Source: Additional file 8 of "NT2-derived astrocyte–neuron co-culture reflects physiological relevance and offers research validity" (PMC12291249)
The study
The authors treat human pluripotent NT2 (Ntera-2 cl.D1) cells with retinoic acid for 4 weeks, separate the less adherent neurons from the adherent cells, and compare the resulting neuron-enriched and astrocyte cultures by proteomics, staining and electrophysiology.

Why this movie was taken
To show living cells of the "mature astrocyte" (mA) culture, during the sixth week of maturation after retinoic acid. The authors put this culture at about 95% astrocytes and 5% neurons; uridine and fluorodeoxyuridine are added during maturation. There is no fluorescent marker: a single grey panel of integrated modulation contrast, at 37 °C and 5% CO2, one image every 10 min for 72 h (clock printed top left). The scale bar is probably 100 µm, judging from the file name.

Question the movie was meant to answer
What do the cells in this culture look like, and how do they behave over three days?

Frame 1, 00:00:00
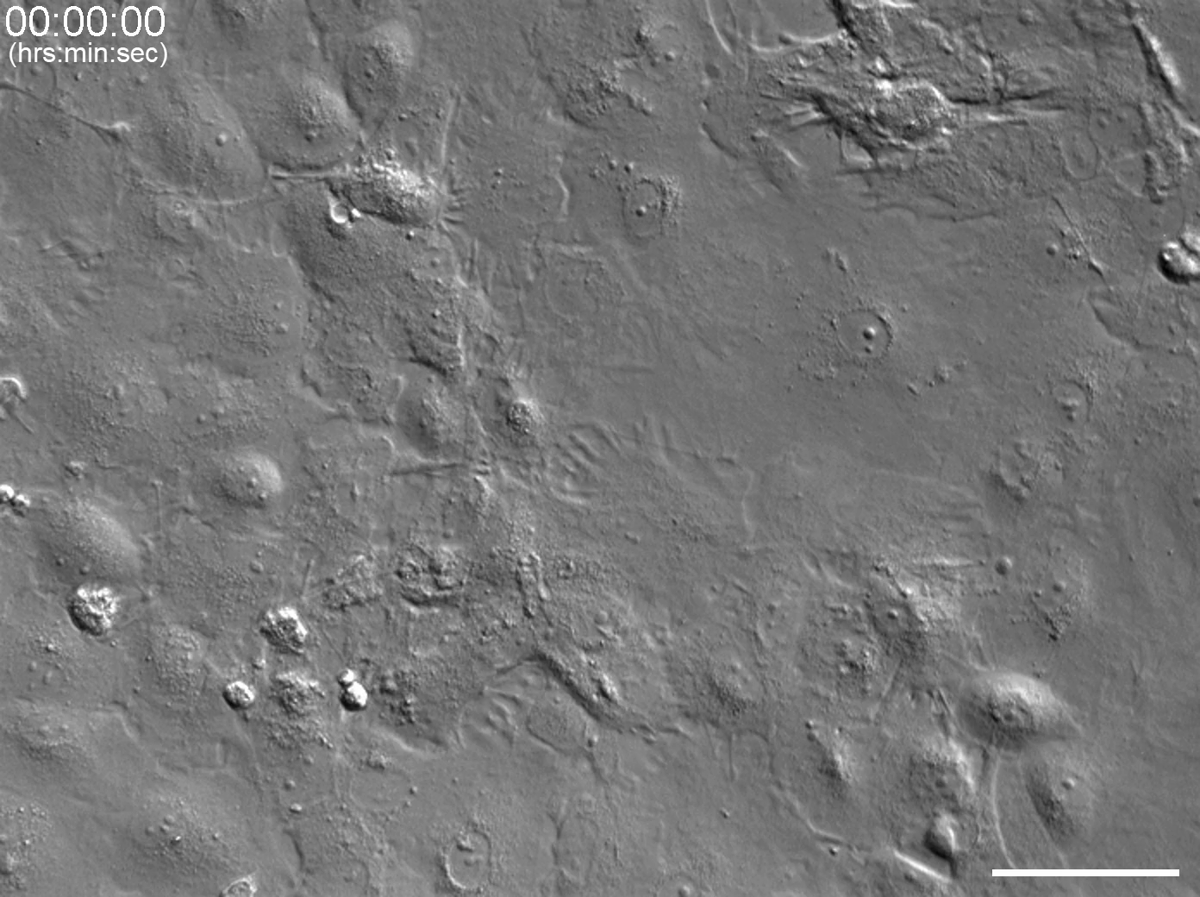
This culture is a sheet of human astrocyte-like cells made by driving NT2 stem cells with retinoic acid, with a small minority of neurons expected among them. Cultured astrocytes typically spread thinly through integrin adhesions and actin, touch their neighbours, and crawl by extending lamellae and retracting their rear. Fluorodeoxyuridine blocks thymidylate synthase and so removes cells that still replicate DNA, while uridine spares RNA synthesis; the remaining population should therefore be largely non-dividing. Three days of imaging will test how settled it is: whether cells move, reshape, divide or die.

At the start, most cells are so flat and closely apposed that their borders nearly vanish, and many are recognisable only by a large oval nucleus with prominent nucleoli and a surrounding cluster of granules, probably organelles such as lysosomes and mitochondria. Other cells are domed and thus less spread. A few thick, rough-surfaced cells bear spiky fibres, suggesting retraction or tension on remaining adhesions. Thin processes cross the sheet, but without a marker they could be neuronal or glial. The small, rounded, highly refractile bodies on the sheet, some granular and some paired, are probably dying cells or their remains, although loosely attached living cells are possible; one frame cannot decide.

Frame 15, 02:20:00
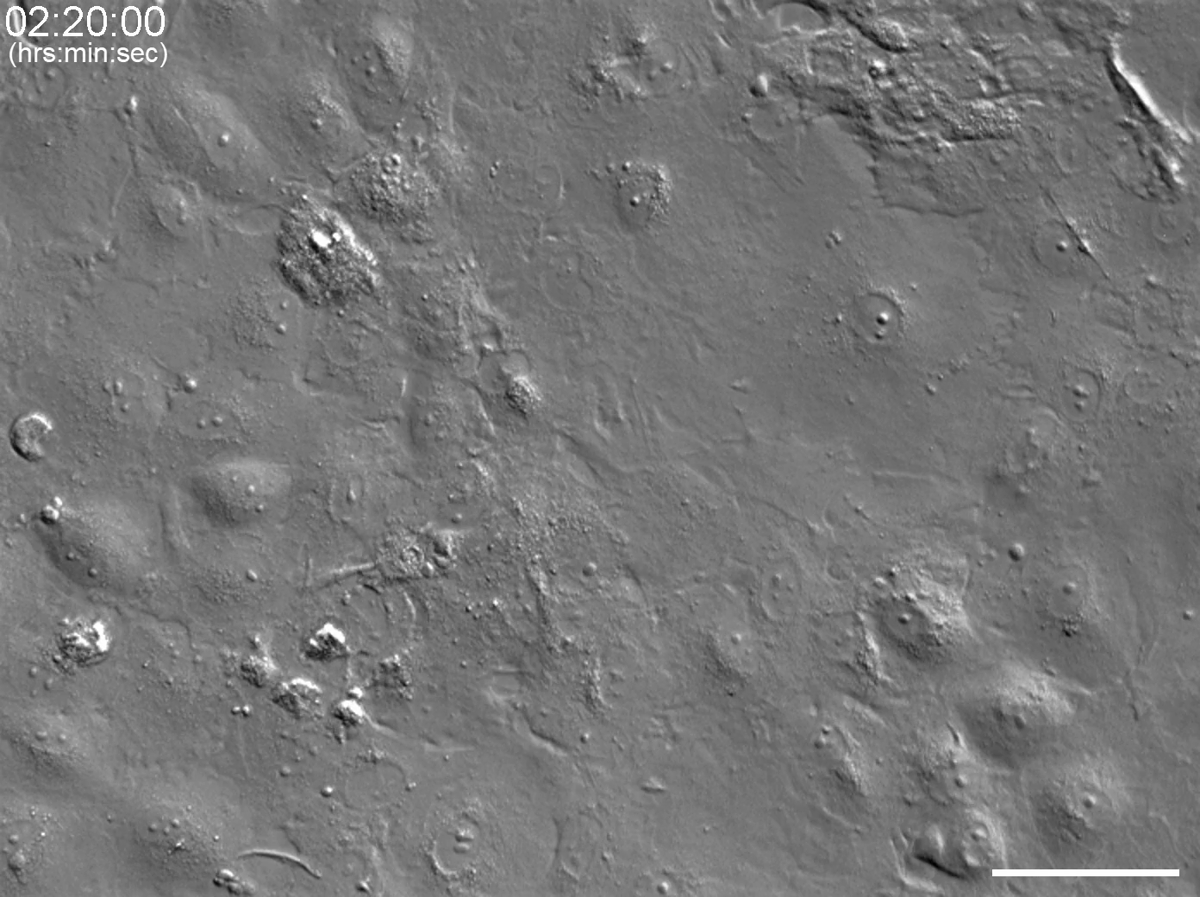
The sheet is remodelling shape within tens of minutes while staying largely in place: most flat cells keep their nuclei near the same neighbours, and I see no division. The two thick, spiky cells lose their taut fibres and flatten, one into a granular mound and the other into a wrinkled sheet, so their earlier retraction was at least partly reversible. Meanwhile a smooth domed cell beside the first gathers into a rough, raised mass between about 20 and 50 minutes, then holds that form. Such speed fits actomyosin contraction with adhesion release, although early death or a cell crawling over its neighbour remains possible. Another domed cell broadens, probably by respreading.

The small refractile bodies shift, and some change from compact to irregular outlines. This weakens my earlier reading of them as mainly dying cells or remains: some may be living, loosely attached cells, although blebbing or being dragged by the sheet would look similar.

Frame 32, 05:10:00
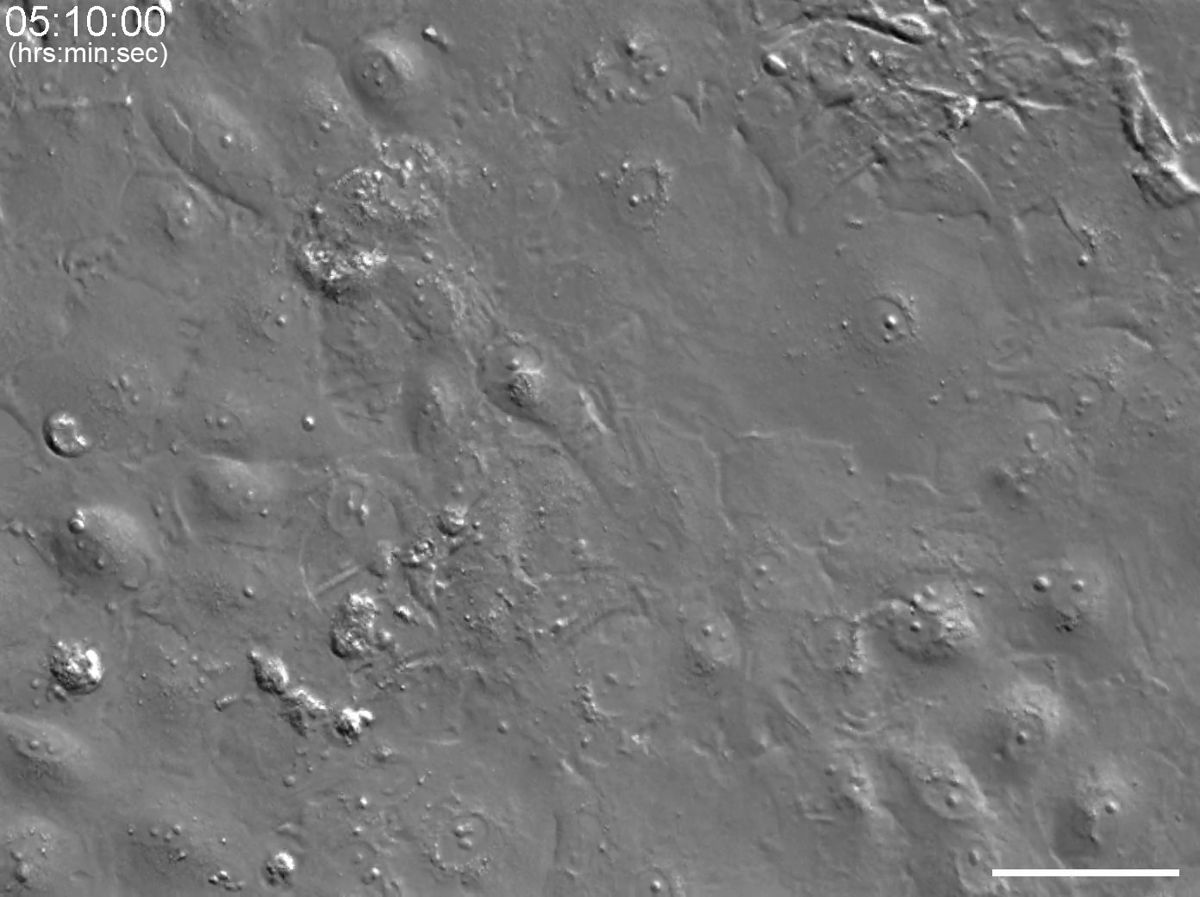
The sheet keeps cycling between spreading and contraction, again with no visible division and most flat nuclei near the same neighbours. The wrinkled sheet that had relaxed now draws into ridges with tapered points, as expected if actomyosin pulls against a few remaining adhesions; its earlier flattening was therefore temporary. One cell near the top rises into a smooth dome within about two hours, while a central cell stands out as an elongated body with a trailing or leading extension.

The rough mass did not hold its form: it rounds, compacts by about one hour, then slides against its granular neighbour and bends into a crescent. Active crawling or being pulled by that neighbour would both explain this, and a shrinking, dying cell remains possible.

One refractile body travels roughly 20 µm and stays rounded, while others regroup and one enlarges. Granular material around a nucleus-like ring disperses into scattered clumps, but the ring itself stays in place. Scattering remains of a neighbouring dead cell would fit that better than loss of the ringed body. The refractile population is thus probably mixed, with both living cells and remains.

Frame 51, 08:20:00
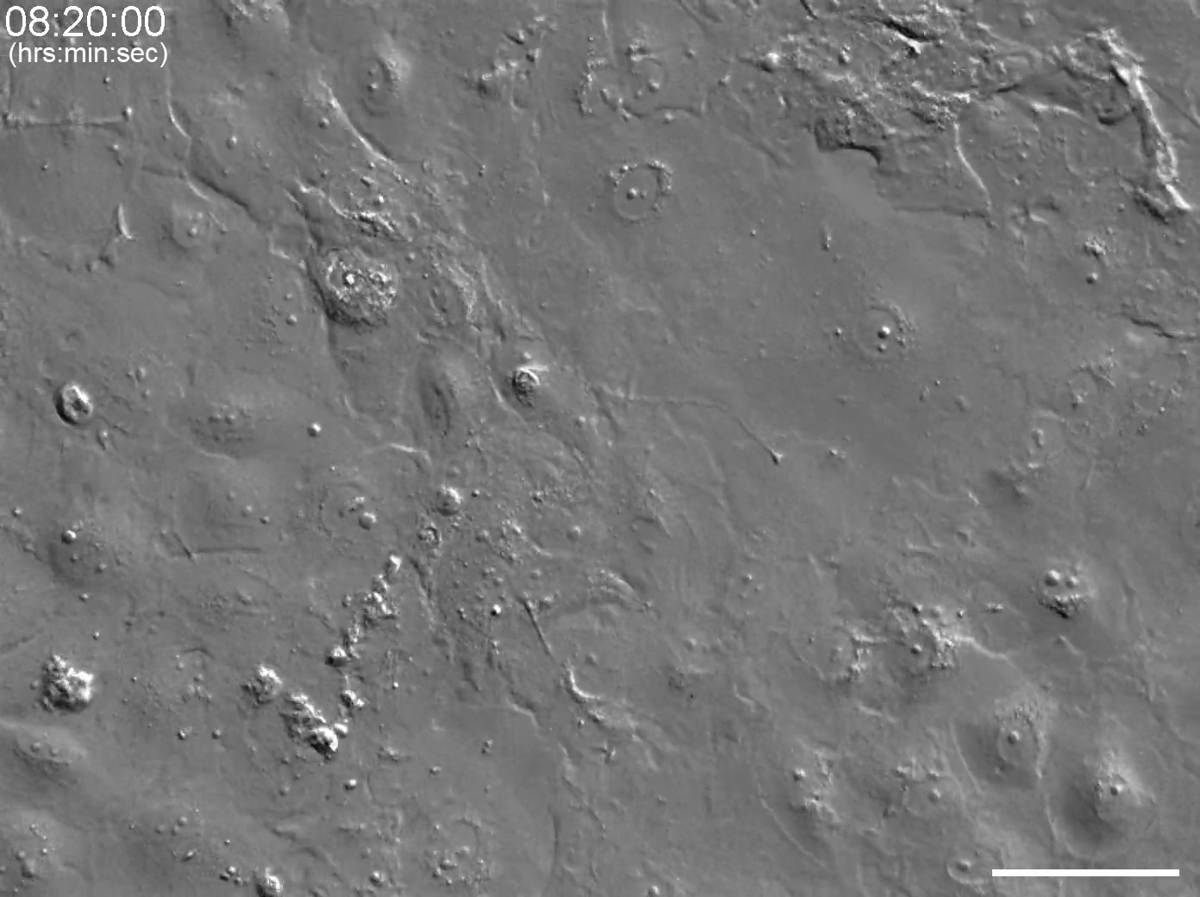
Contracted cells are relaxing back into the sheet while one refractile body falls apart, so shape cycling and probable cell loss continue side by side. The central elongated cell and several domed cells on the left and at the top flatten over about three hours, as expected if actomyosin tension falls and adhesions spread again. Two cells at the lower right remain domed, so the cycles are not synchronous. The wrinkled sheet withdraws its tapered points and gathers into a thick edge, probably as adhesions release under tension.

The rough crescent-shaped mass opens into a granular disc that still carries bright refractile inclusions like those on this cell at the start. Opening again as one coherent body makes a shrinking, fragmenting cell less likely, but does not by itself show that the cell is alive.

One refractile body elongates, compacts, then after about 06:40 breaks into a string of beads. That fits late apoptotic fragmentation, or debris drawn out along a process or cell border. Flat nuclei stay near their neighbours, and I see no division.

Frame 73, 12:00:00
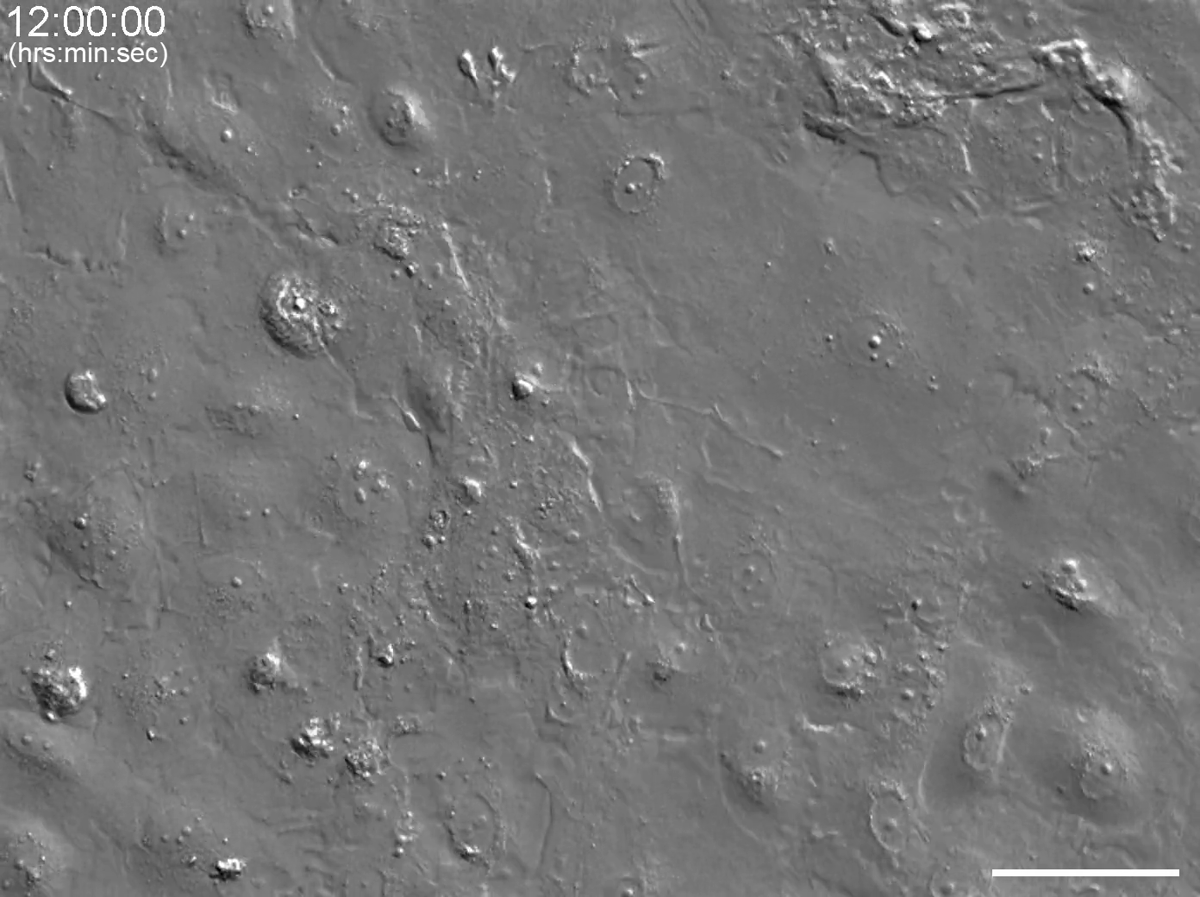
The sheet is dispersing the remains of the fragmented body, while one raised cell moves and then stops. The bead string fades to loose granules within about 40 minutes and is nearly gone by 10:10. Fragments may have come apart or washed off; astrocytes can also engulf dying-cell remains, but I see no uptake. The irregular clump below it splits into two granular bodies by 10:50. Without a preceding mitotic figure, this looks like fragments or attached cells separating, not division.

The granular disc slides roughly 30 µm, mostly before 09:00, then stays there, keeping its bright internal spots. That strengthens the case for an intact cell, either crawling or recoiling after an adhesion gave way.

Contraction continues locally: V-shaped ridges come and go at separate places, probably brief retractions of cell edges, though passing debris could look similar. The wrinkled sheet's thick arm becomes granular and beaded, and one of the two lower-right domed cells flattens as its neighbour stays raised.

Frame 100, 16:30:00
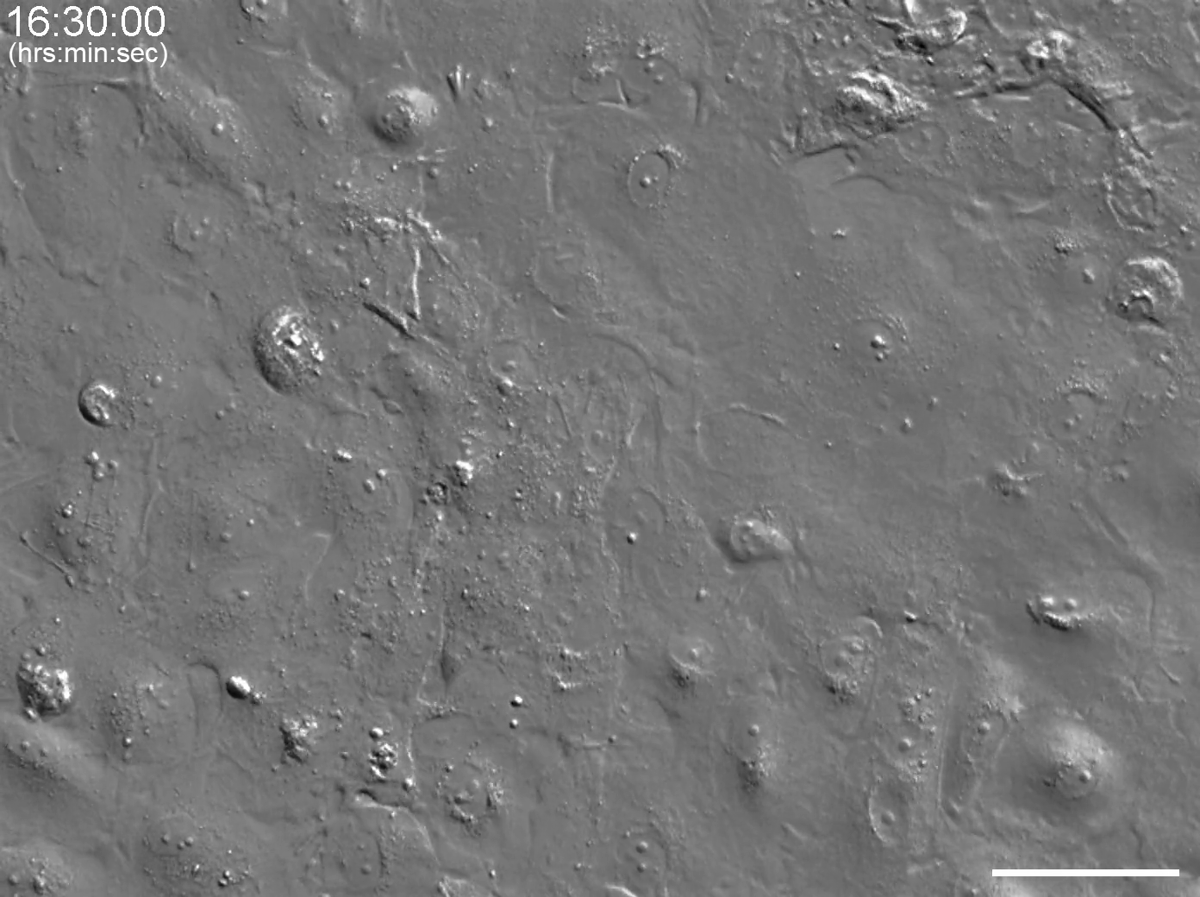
Contraction resumes across the sheet, and near the right edge it is abrupt. There a flat cell's border folds into a ridge by 15:10, and within half an hour the cell has gathered where it lay into a rough, rounded body. Elsewhere the change is slower: one upper-left cell, already raised at 12:00, tightens into a taller dome by 13:30, and a flat central cell draws up around its nucleus mostly after 15:40. Actomyosin tension with adhesion release would explain all three; for the abrupt one, early death or mitotic rounding also remains possible, but I see no division. The wrinkled sheet draws into a thick mound late in the interval, while its beaded arm thins and a granule-ringed nucleus becomes clearer there.

The granular disc creeps roughly 20 µm and becomes a smoother oval, so its earlier stop was only a pause. Slow crawling now seems likelier than a single elastic recoil, though neighbours could be pulling it.

One irregular granular body condenses by 13:30 into a compact, highly refractile bead with a small attached bleb, probably a dying cell. Another clump disperses.

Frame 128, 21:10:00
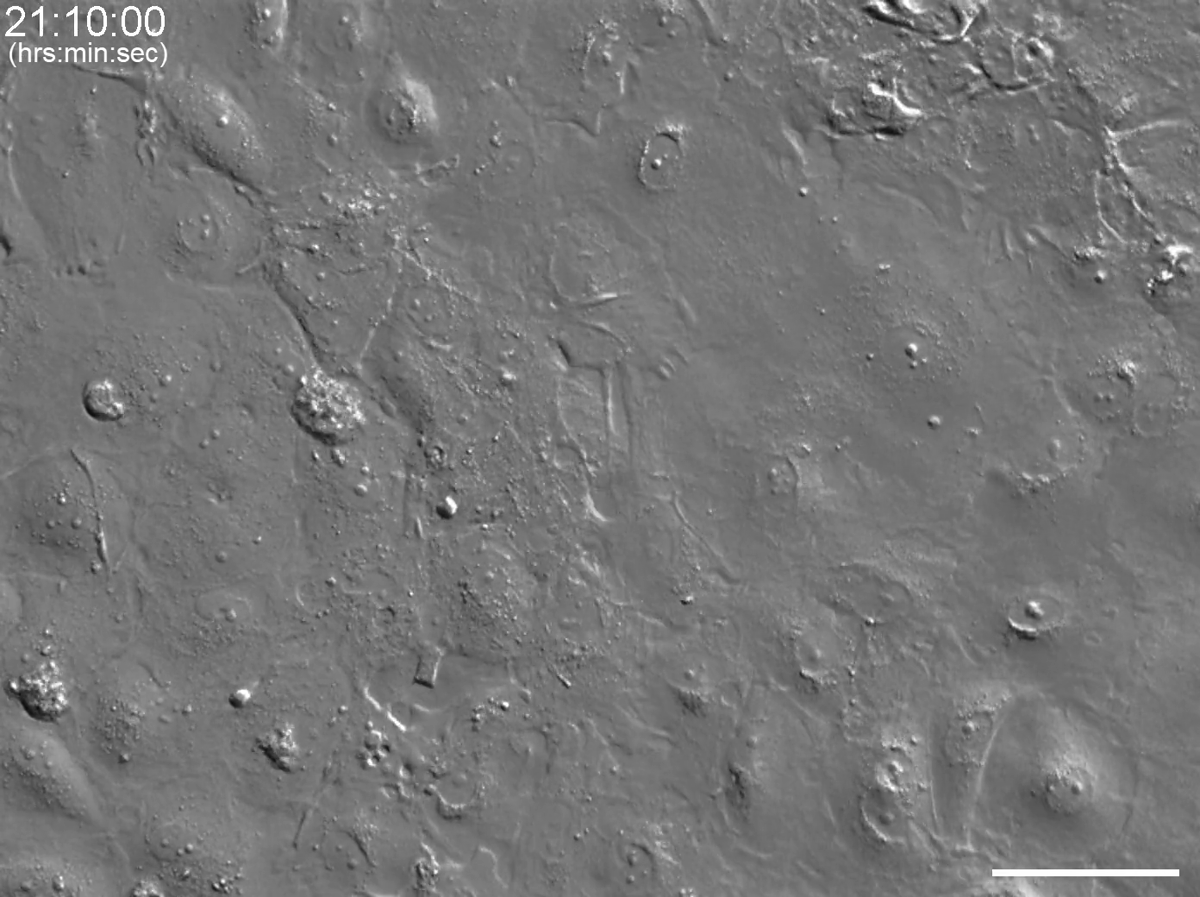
The granular disc is probably crawling while still tethered to the sheet. It advances about 35 µm, with the largest step between roughly 18:50 and 19:40, when it narrows to a teardrop ahead of a taut strand reaching back toward a raised cell at the upper left. It then rounds up and nearly stops, with two strands converging on it. Actin-driven advance with a stretched rear would fit, but the strand could equally be a neighbour's edge pulling it or being pulled.

The raised central cell flattens by about 18:00, so its contraction lasted only a few hours. Another flat cell rises around its nucleus and softens again, while a neighbouring edge draws into tapered points. The wrinkled mound relaxes into open ridges.

The rough cell near the right edge becomes irregular without producing a daughter pair, weakening mitotic rounding. A central refractile clump condenses into a compact bead by 18:50, probably from shrinkage of a dying cell.

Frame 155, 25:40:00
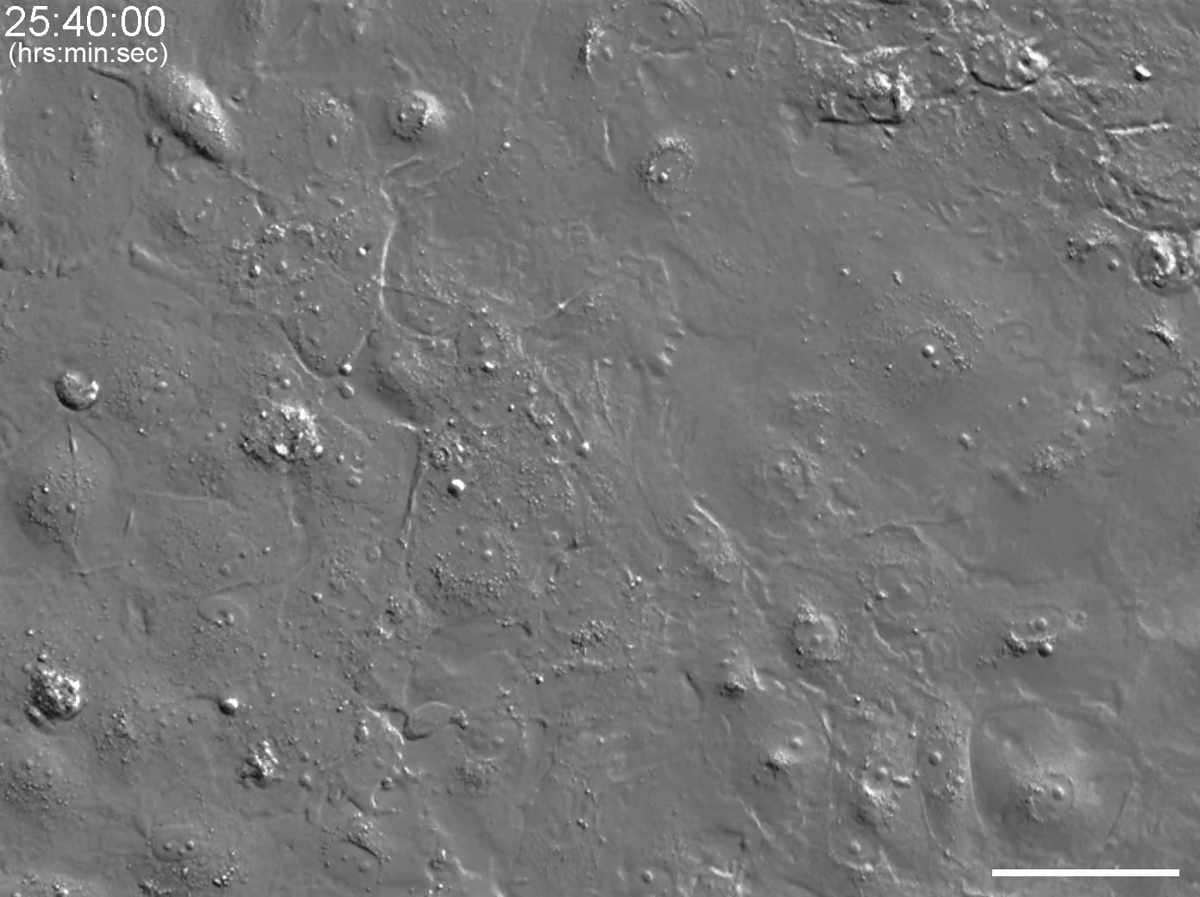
The granular disc separates from its tether and reverses, backing roughly 30 µm away, mostly after 24:10, while loosening from a compact mound into scattered granules. The strand that had seemed to pull on it stays behind as a curved edge near the neighbouring cells. My earlier idea that this was the disc's own stretched rear now looks less likely; it was more probably a neighbour's retracting edge. The disc may be respreading after losing that contact, although disintegration is again possible, since I can no longer make out an intact outline.

Tension shifts elsewhere. The upper-left cell draws into a narrower, taller oval, while the central tapered ridges soften into fine wrinkles. At lower right the slender cell keeps a taut edge where it faces the large domed cell, which suggests sustained tension there.

The rough cell near the right edge rounds up again by 25:40; contraction and early death both remain possible, with no daughter pair visible. The ring-like body at lower right proves to be a cell's nucleus and its perinuclear granules: the bright rim softens and a refractile granule leaves the nuclear outline, while the nucleus and its nucleolus stay in place. Flattening of a raised cell explains this better than cell loss.

